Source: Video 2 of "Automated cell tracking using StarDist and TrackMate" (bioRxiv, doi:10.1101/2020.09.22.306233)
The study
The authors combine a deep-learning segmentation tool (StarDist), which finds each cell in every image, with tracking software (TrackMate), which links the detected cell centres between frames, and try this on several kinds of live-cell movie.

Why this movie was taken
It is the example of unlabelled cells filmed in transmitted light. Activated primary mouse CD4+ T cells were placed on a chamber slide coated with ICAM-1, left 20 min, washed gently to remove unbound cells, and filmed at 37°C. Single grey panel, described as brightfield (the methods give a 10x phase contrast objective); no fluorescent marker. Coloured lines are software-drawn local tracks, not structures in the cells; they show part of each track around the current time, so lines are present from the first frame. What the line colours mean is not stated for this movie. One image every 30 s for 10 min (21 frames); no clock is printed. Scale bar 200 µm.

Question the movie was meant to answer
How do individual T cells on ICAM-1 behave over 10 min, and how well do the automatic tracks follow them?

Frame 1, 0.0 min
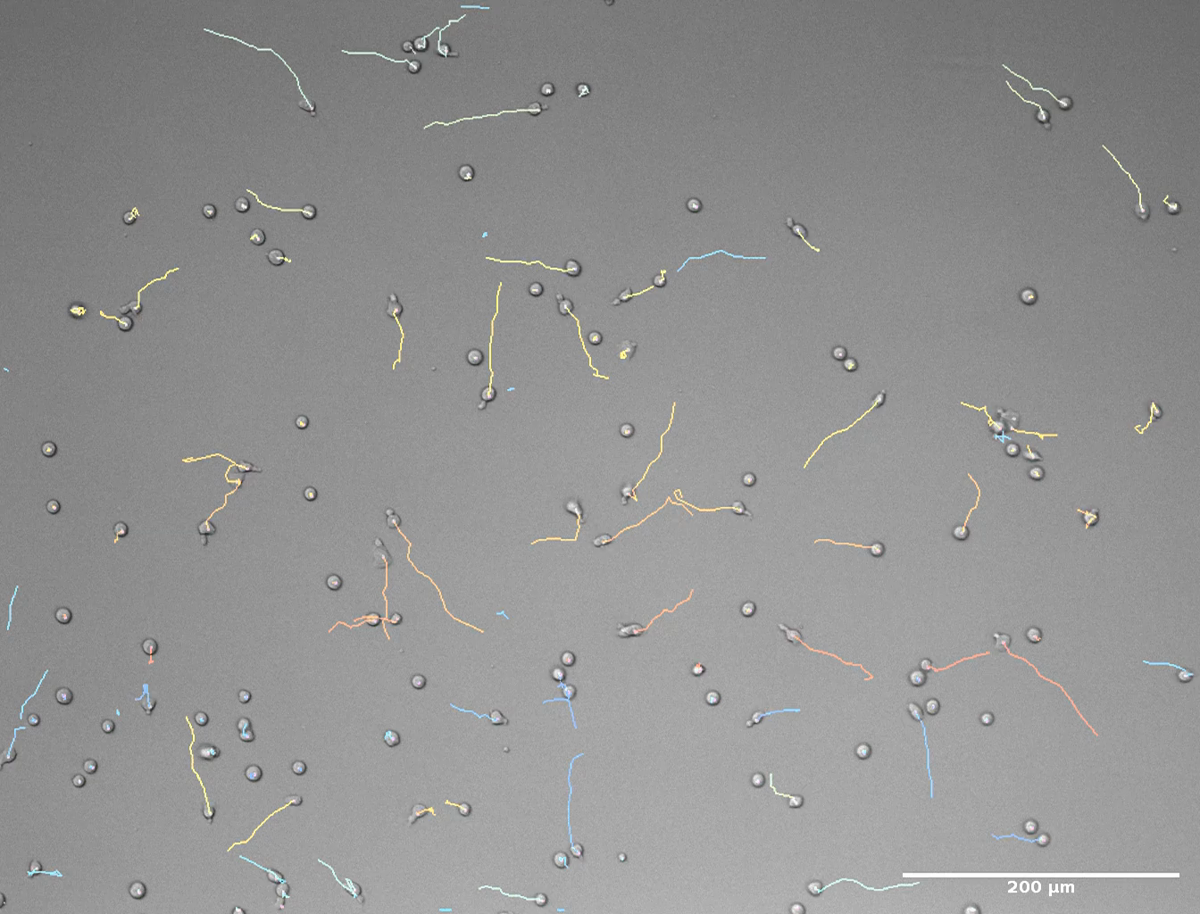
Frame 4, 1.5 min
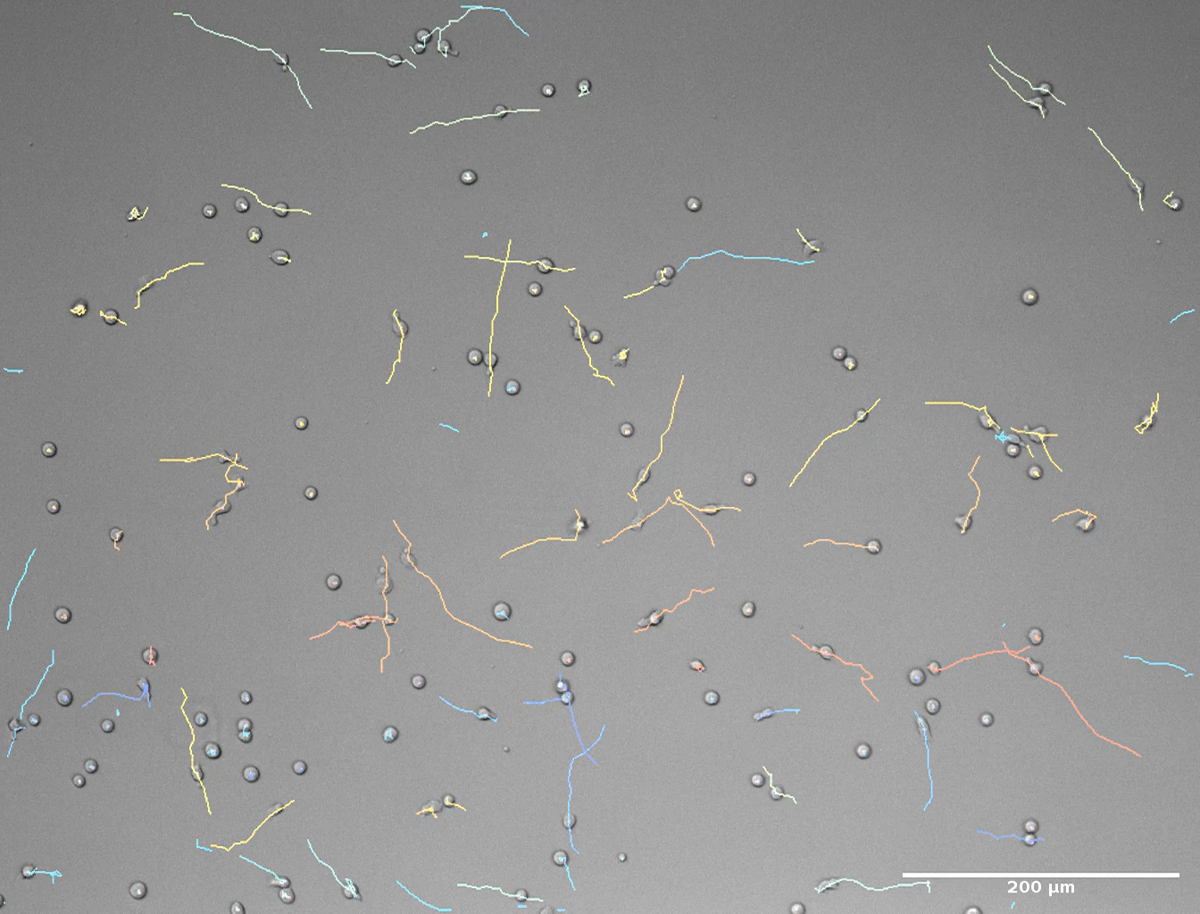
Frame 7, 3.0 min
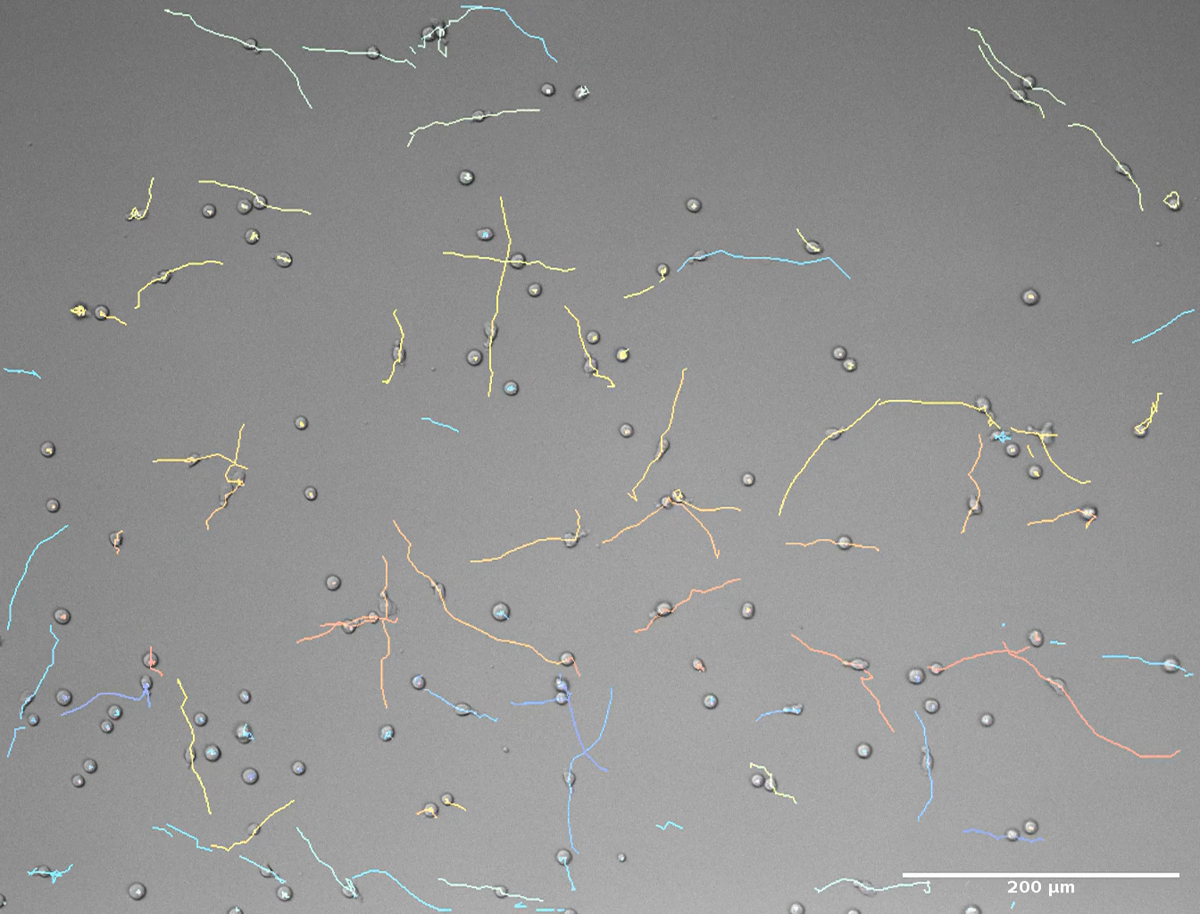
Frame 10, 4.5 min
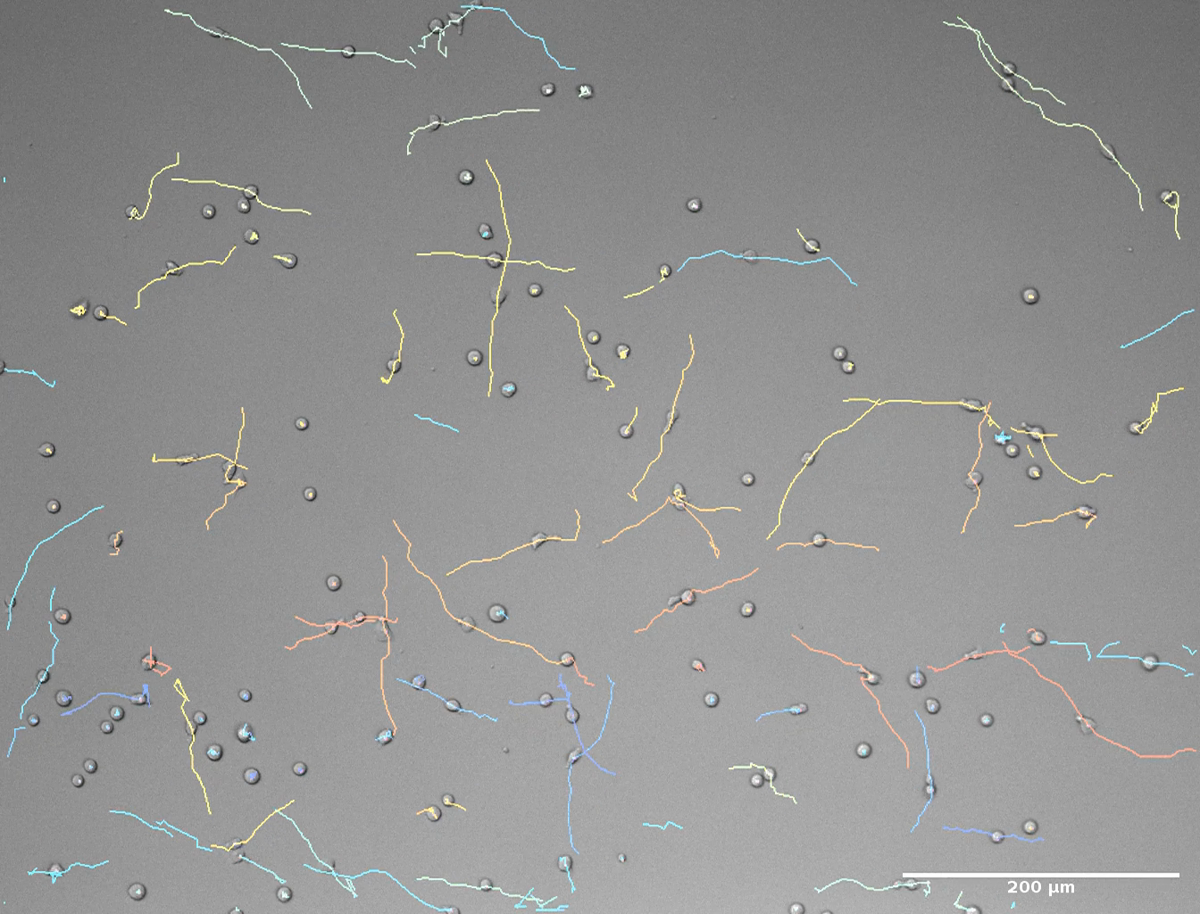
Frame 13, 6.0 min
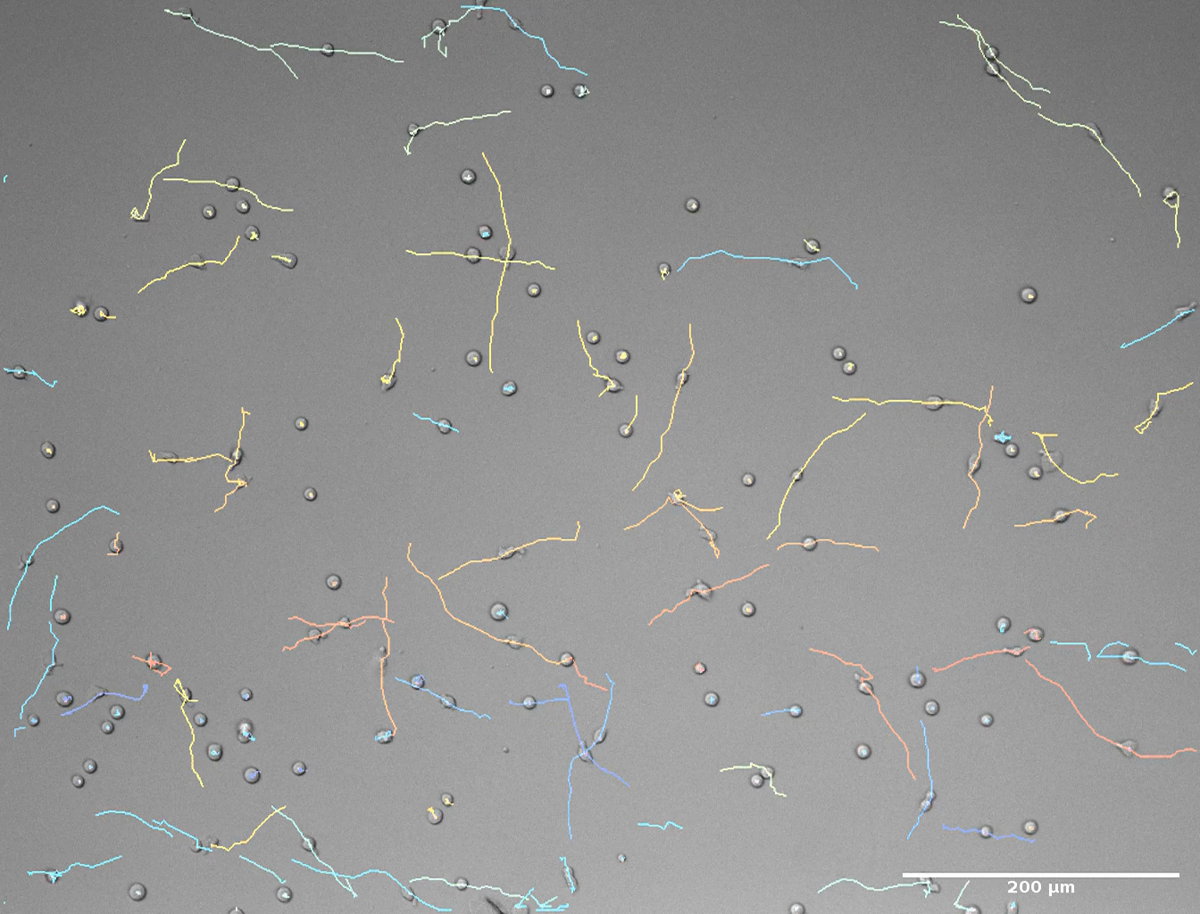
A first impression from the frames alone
Round, unpolarised cells slide at nearly constant speed on one shared heading while crawlers share none. Seen: the clearest slider moves all 10 min at roughly 12 µm/min with only small step-to-step variation and no front or knob. About ten round cells share its heading within about 30°, while many other round cells stay fixed and elongated cells go all ways. Inference: weak fluid drift of loosely held cells fits best, so round cells seem to fall into gripping and non-gripping classes. A motile mode with a hidden contact zone, or a weak bias sensed only by unpolarised cells, remains possible. Either way, this motion is as fast as slow crawling, so speed alone would misclassify it.

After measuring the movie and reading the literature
Loose round T cells drift together, mimicking crawling
Twelve round T cells all slide left at about 5 to 12 micrometres a minute, probably carried by a weak fluid current, and the tracking software draws them as if they were crawling.

T cells on ICAM-1 are expected to grip, polarise and crawl. Beside crawlers and fixed round cells, this movie contains a third group: smooth round cells travelling left. No test of cause can be run on it (no beads, fixed cells, inhibitors or chamber rotation), so what follows separates motion seen from mechanism inferred.

I re-tracked the cells with the drawn lines masked. A re-check of slider contacts found one identity swap that had counted one cell twice. Corrected, 12 of 66 moving tracks are mostly round, and 12 of 12 head within 30° of 174° (R=0.98, median 8.8 µm/min). Removing a cell touching a crawler and an irregular one leaves 10 of 10 within 15°. Without a cut-off, rounder movers are more aligned (rho -0.34, p=0.005). Forty-six elongated movers have no common heading, though 10 of them happen to go the same way, and 52 fixed round cells do not move. The clearest slider covers 12.2 µm/min throughout. One part of the first reader's title fails: sliders as a class are not steadier in speed than crawlers (p=0.29), although they scatter less sideways.

Passive transport explains this best. In 2 of 2 clear encounters with a fixed cell, a slider went round it in contact and carried on left. Of seven cells appearing mid-field, five stuck and two slid left at once, one slowing to a stop. Two blurred arrivals lay 21-24 µm to the right of an in-focus cell seen 30 s later, as a leftward current above the surface would give; a third moved only 5 µm and at 127°. Defocus under oblique-looking light could mimic such a shift, and slider speeds show no shared fluctuation. A tilted slide is therefore a live rival, and active gliding is unlikely but untested. The first reader's gripping and non-gripping classes are supported only as states: tracks 58, 156 and 164 change speed from or to rest.

The other two movies cannot test this. Fig. 2D appears to plot the clearest slider without comment, and slider speeds lie inside the pooled Fig. 2E spread; the passages retrieved do not mention drift. The nearest work opened separates flow-displaced from crawling T cells in pumped chambers. What remains is a small, practical case: in one nominally still well about 18% of moving tracks (12 of 66) are probably passive at the speed of slower crawlers, and whole-field correction would not remove them. Dropping them barely changes the medians.

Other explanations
1. Sliding or rolling down a tilted slide, about 10%. Also gives one heading, contact deflection and sticking. By textbook estimate (not measured) a few degrees would suffice. Against: it does not readily explain the 21-24 µm sideways step of 2 of 3 blurred arrivals.
2. Active round gliding mode, or a cue sensed only by unpolarised cells, about 4%. For: not excluded at this magnification. Against: one direction from first appearance (2 of 2 sliding arrivals) while fixed round cells and crawlers ignore it.
3. Stage drift, <1%: 52 fixed round cells stay put.
4. Overlay or tracker artefact, <1%: cells translate in raw crops. One swap did inflate my own first count by one.
5. Towing by crawlers: a candidate for 1 of 12 (track 6), not for the rest as a group.
6. Chance alignment: maximum R 0.90 in 100,000 random draws of 12 from the 66 movers, against 0.98 observed.

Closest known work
Nearest: PMC11999694 UFMTrack (passages read), which tracks T cells displaced by imposed flow when not firmly attached and separates that from crawling. Same idea; differs in pumped flow and endothelium. What is left as new: the same contamination in one nominally still well, in a published tracking example.
- PMC4334969 (passages read): fluid flow and sample movement cause global drift that inflates T-cell motility. Here only loose cells drift, so global correction would not help.
- PMC7670479 (passages read): journal version of the source; drift not mentioned there.
- PMC6527389 and PMC10651737, passages read: T cells on ICAM-1 crawl upstream under imposed flow and randomly without it. Crawlers here show no net bias.
- PMC10513376 (passages read): its 'round' class are non-protruding cells in long contacts, not drifters.
- PMC3212573 (abstract opening only): amoeboid gliding and swimming; a lead for the active rival only.

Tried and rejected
- First segmentation picked up pale track lines; replaced with a stricter mask.
- My earlier statement that track 14 stops dead on touching a cell: wrong, an identity swap; the cell goes round and continues as track 155. Count changed from 13 of 67 to 12 of 66.
- Track 98 likewise appears to hold the earlier part of slider 180. Joined, it heads 158° at 5.9 µm/min but is round in only 55% of frames, so it would fail the roundness rule; R among ten stays 0.99.
- Steady speed as a class marker: rejected, p=0.29.
- Speed against size (rho 0.27, p=0.38) or y (rho -0.40, p=0.17), both on the uncorrected 13: no relation.
- Shared speed fluctuations: none.
- Search for more faint floaters: no further usable ones.
- Effect on this movie's summaries: dropping the 12 shifts median path speed from 0.193 to 0.203 µm/s and straightness from 0.884 to 0.875, so small.

